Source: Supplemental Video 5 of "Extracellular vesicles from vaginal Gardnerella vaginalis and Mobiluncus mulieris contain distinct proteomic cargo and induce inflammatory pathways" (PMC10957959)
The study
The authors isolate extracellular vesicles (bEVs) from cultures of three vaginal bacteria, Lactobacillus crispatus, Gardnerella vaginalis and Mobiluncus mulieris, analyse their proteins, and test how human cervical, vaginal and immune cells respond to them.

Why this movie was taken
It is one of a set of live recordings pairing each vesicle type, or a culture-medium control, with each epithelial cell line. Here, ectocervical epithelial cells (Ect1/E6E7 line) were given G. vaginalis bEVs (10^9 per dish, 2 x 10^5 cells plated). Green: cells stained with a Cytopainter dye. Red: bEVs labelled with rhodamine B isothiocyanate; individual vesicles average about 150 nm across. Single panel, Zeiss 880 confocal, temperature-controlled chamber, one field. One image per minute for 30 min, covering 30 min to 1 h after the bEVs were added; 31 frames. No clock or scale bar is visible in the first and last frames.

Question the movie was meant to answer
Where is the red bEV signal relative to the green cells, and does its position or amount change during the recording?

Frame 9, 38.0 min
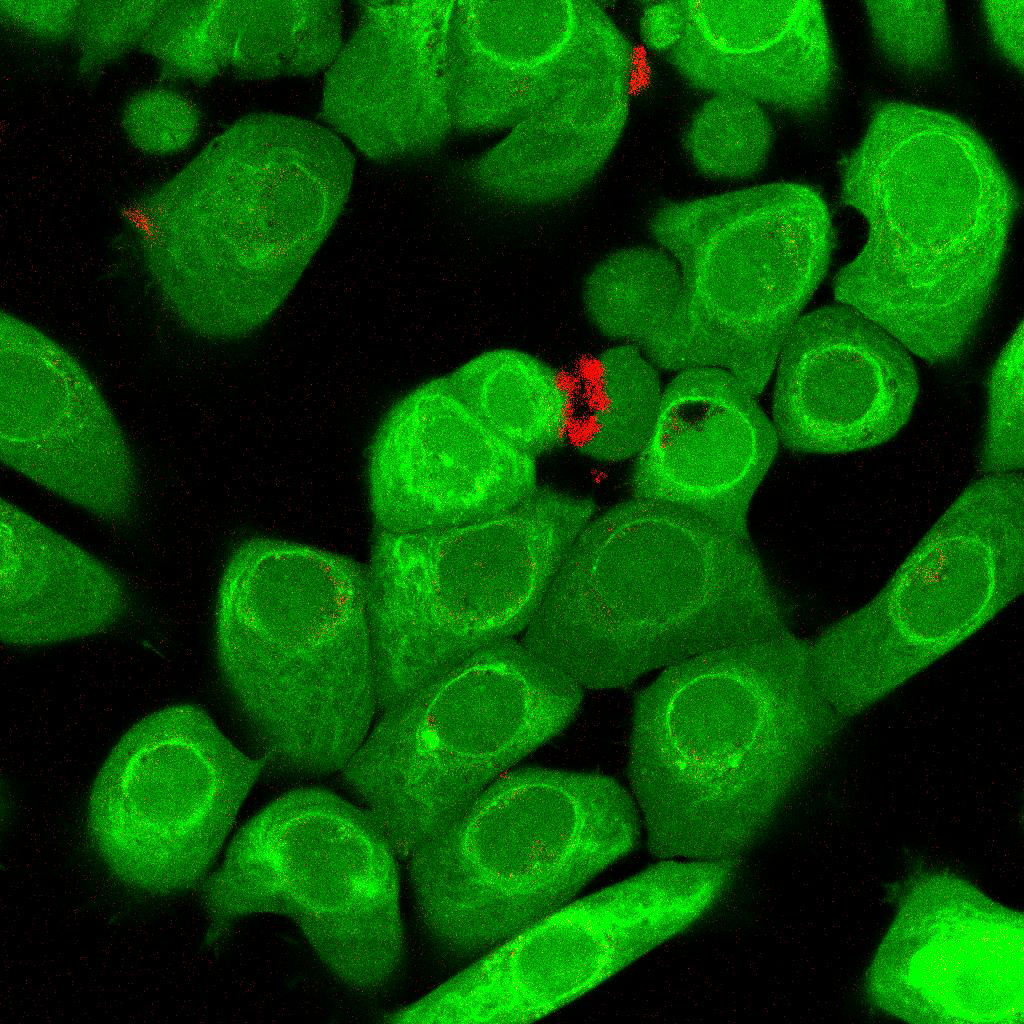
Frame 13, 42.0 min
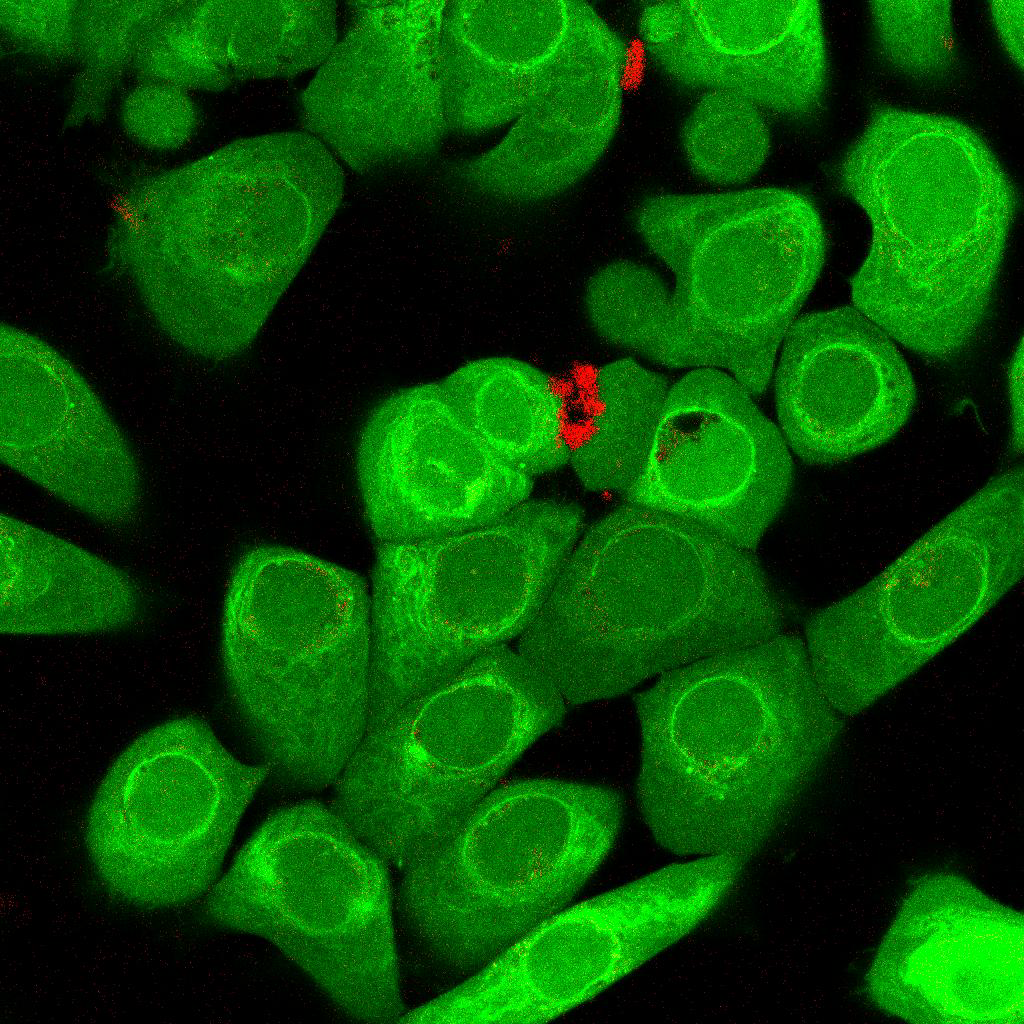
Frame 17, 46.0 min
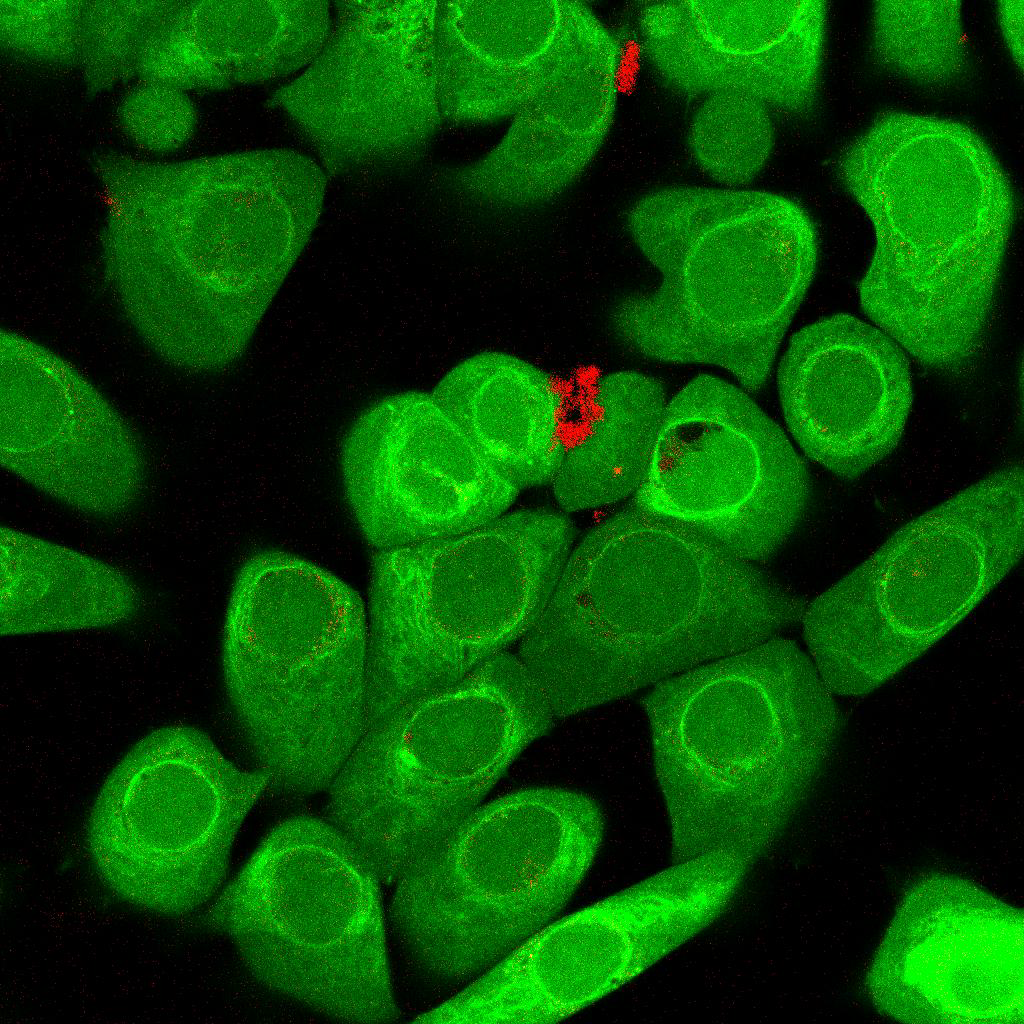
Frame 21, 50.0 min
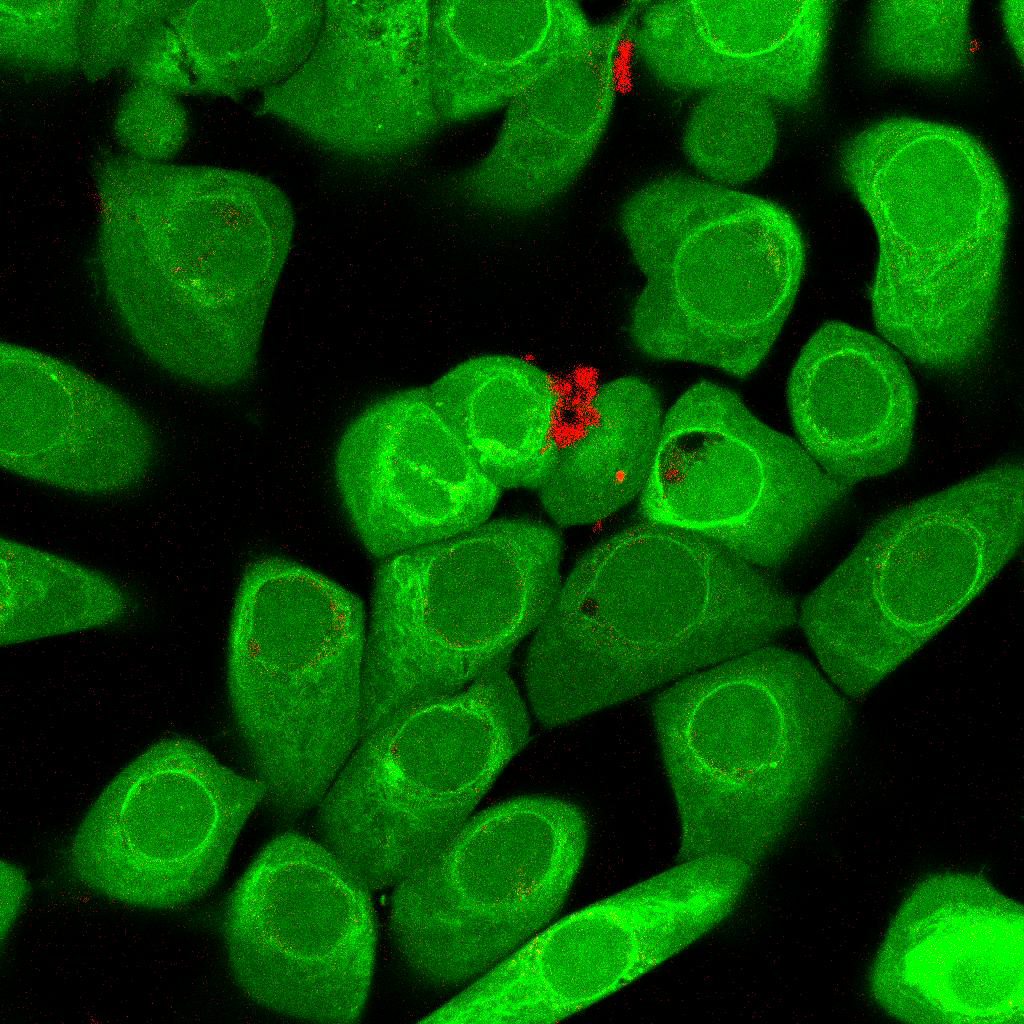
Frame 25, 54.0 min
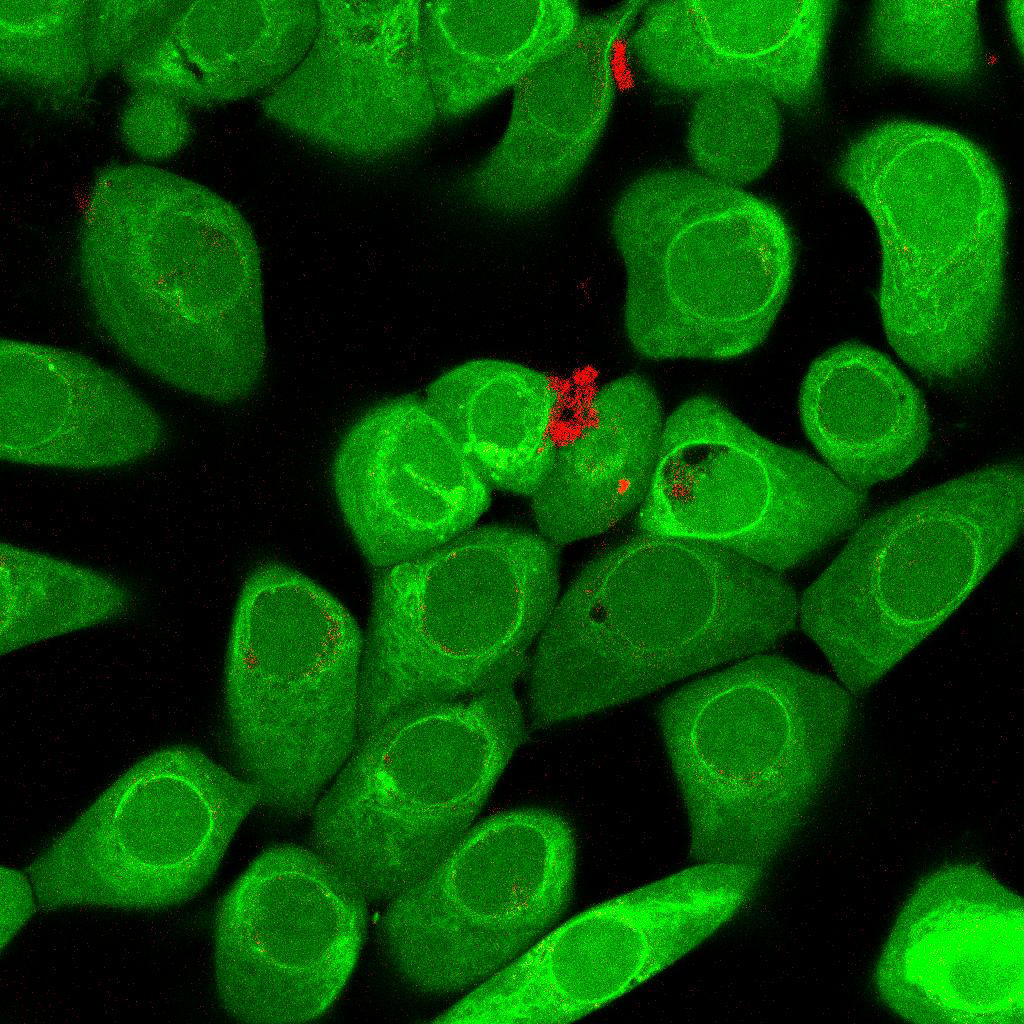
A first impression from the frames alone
BEV specks fill a Cytopainter-poor pocket that indents or overlies the nucleus. Seen: the empty space and its specks lie inside the curve of the bright nuclear rim. The specks sit in a Cytopainter-dim patch that extends from the space over one side of the nucleus, and they increase from about 36 min to the end. Known: large endocytic vacuoles can press a nucleus into a crescent, and deep nuclear invaginations can hold cytoplasmic organelles. Inference: bEVs may be gathering in, or on the membrane of, one large compartment (fused endosomes, a macropinosome or an autophagic vacuole) that dents the nucleus, rather than in scattered small endosomes. A nuclear invagination loaded with vesicles is a less likely alternative. The notes describe the specks as beside the space but do not explain its position inside the nuclear outline.

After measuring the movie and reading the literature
Red vesicle patch grows beside one nucleus
In one cell of one movie, a patch of red-labelled bacterial vesicles grows over half an hour in a dim hollow inside the bright ring around the nucleus, beside rather than mainly in a dark bubble; what holds the vesicles there, and whether the nucleus is really dented, was not tested.

What cannot be decided comes first: these single-plane, two-colour movies lack a z-stack, DNA, lamin or endosome marker, so the compartment, its place relative to the nucleus, and any denting are untested. My focus control also failed.

What is seen, in 1 cell of 1 movie, is real. A bright Cytopainter ring, normally read as the nuclear border, encloses a dim sector with a black hole and red specks. With the ring fitted in 31 of 31 frames, the pocket grew from 14% to 21% of the ring area and bright red pixels in that half rose from about 12 to 206, against 0-1 in clean nucleoplasm. Gain, merging and bleed-through do not explain it: red elsewhere fell, and red-green coupling is 0.26-0.36 in the patch against 0.77-0.83 in nucleoplasm. The cell spread and the ring area rose 80%, but mostly before frame 17; from then the area changed by 3% while bright red pixels went from 61 to 244. A shift in depth remains possible.

The first reader's 'one large compartment' is only partly supported. Red was lower in the black hole than in the dim zone in 16 of 16 printed frames (9 vs 44 at frame 31), and the hole did not grow after frame 9. Against this, hole red came close to the dim zone at frames 3 and 21. The zone is lobed late in the movie. I favour, at about 55%, many small endosomes or lysosomes in a juxtanuclear zone beside an ordinary vacuole, all within a perinuclear cage. This is inference.

The exact form appears in 0 of 5 other movies. Specks in one sector of the ring appear in 3 of 5, one closely viewed cell each. Deep red falls with time in Videos 6 and 8, so build-up is not general. The medium control shows no deep red, though it is dimmer, and has a similar black vacuole without red, so the hole is not bEV-specific.

The paper reports perinuclear bEVs, arrows a red mass over a nucleus in Fig. 3c, and prints this cell in Supplemental Fig. 2 under 'Endo', against the 'ectocervical' title. The nearest opened paper, PMC7015872, already shows bacterial vesicles gathering at the nucleus in endo-lysosomes; PMC5362417 shows endosomes in nuclear indentations for mammalian vesicles. What is left is a one-cell time course: a new case of a known kind.

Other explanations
1. One large shared compartment (fused endosome, macropinosome, autophagic vacuole) collecting bEVs inside or on its membrane and denting the nucleus: 20%. For: adjacent hole; hole red above nucleoplasm in most frames and raised at frames 19-23; pocket green about one sixth of nucleoplasm along the profile through the hole. Against: red lower in hole than dim zone in 16 of 16; hole area roughly flat after frame 9 while red rises; pocket lobed. Untested: lysosome, LC3 or dextran label.
2. Nuclear-envelope invagination carrying late endosomes: 10%. For: inside the ring; known for mammalian EVs. Against: broad pocket, no inner bright line in the one sector profiled. Untested: lamin, Rab7, z-stack.
3. Re-spreading or focus change as the sole cause of the rise: 10%; as a contributor, likely. For: ring area +80%. Against: red pixels 61 to 244 after ring area levels off (frames 17-31). The neighbour-nucleus focus control failed, so a z shift is not excluded.
4. Vesicles on the cell surface or in a fold outside the cell: 4%. The ring and cytoplasm surround the pocket in this plane; above and below are untested.
5. Merge, bleed-through or noise: 1%.

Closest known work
Nearest opened: PMC7015872 (passages): B. thetaiotaomicron OMVs in Caco-2 cells and organoids, some close to the nucleus within 15 min live, in LAMP1 endo-lysosomes, with perinuclear compartments up to 10.7 um in organoids. Same: bacterial vesicles gathering at the nucleus. Differs: organism, label, marker support. Left as new: a minute-by-minute record, in one cell, of red growing in a dim pocket inside the perinuclear ring; not a new mechanism.
PMC5362417 (passages): mammalian CD9+ EVs in Rab7 late endosomes within nuclear-envelope indentations and deep recesses, also seen live. Same possible geometry; differs in EV source and in having marker evidence.
PMC5539193 (passages): P. aeruginosa OMV DNA detected in nuclear fractions at 8 and 18 h, not 4 h.
Not opened, search openings only: PMC8363911, PMC7563309, PMC12224920, PMC4579783, PMC13132344.
PMC10957959: source paper, passages opened.

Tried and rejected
Red replacing green in the merge: rejected. Gain drift: rejected. Bleed-through: rejected for the pocket, but likely for faint red on bright rings elsewhere. Focus control on neighbouring nuclei: failed, unstable fits, not used. First ellipse script gave no output and was replaced.
Deep red (>30) across movies at first/middle/last frame gives no general build-up: main 8732/6326/10765 px; Video 8 falls 5274/4460/4352; Video 6 falls 1423/868/389; Video 4 rises 6717/8664/10459 while its background rises 3.5 to 6.0; Video 2 131/339/810; control Video 11 0/0/0. This count mixes clumps and bleed-through. The control is also dimmer overall in cells (red about 6 vs 10 in main), so its zero is weak evidence; Video 6, equally dim, still shows clusters.
A half-dark cell in Video 2 has no red and a flat inner border; not counted.

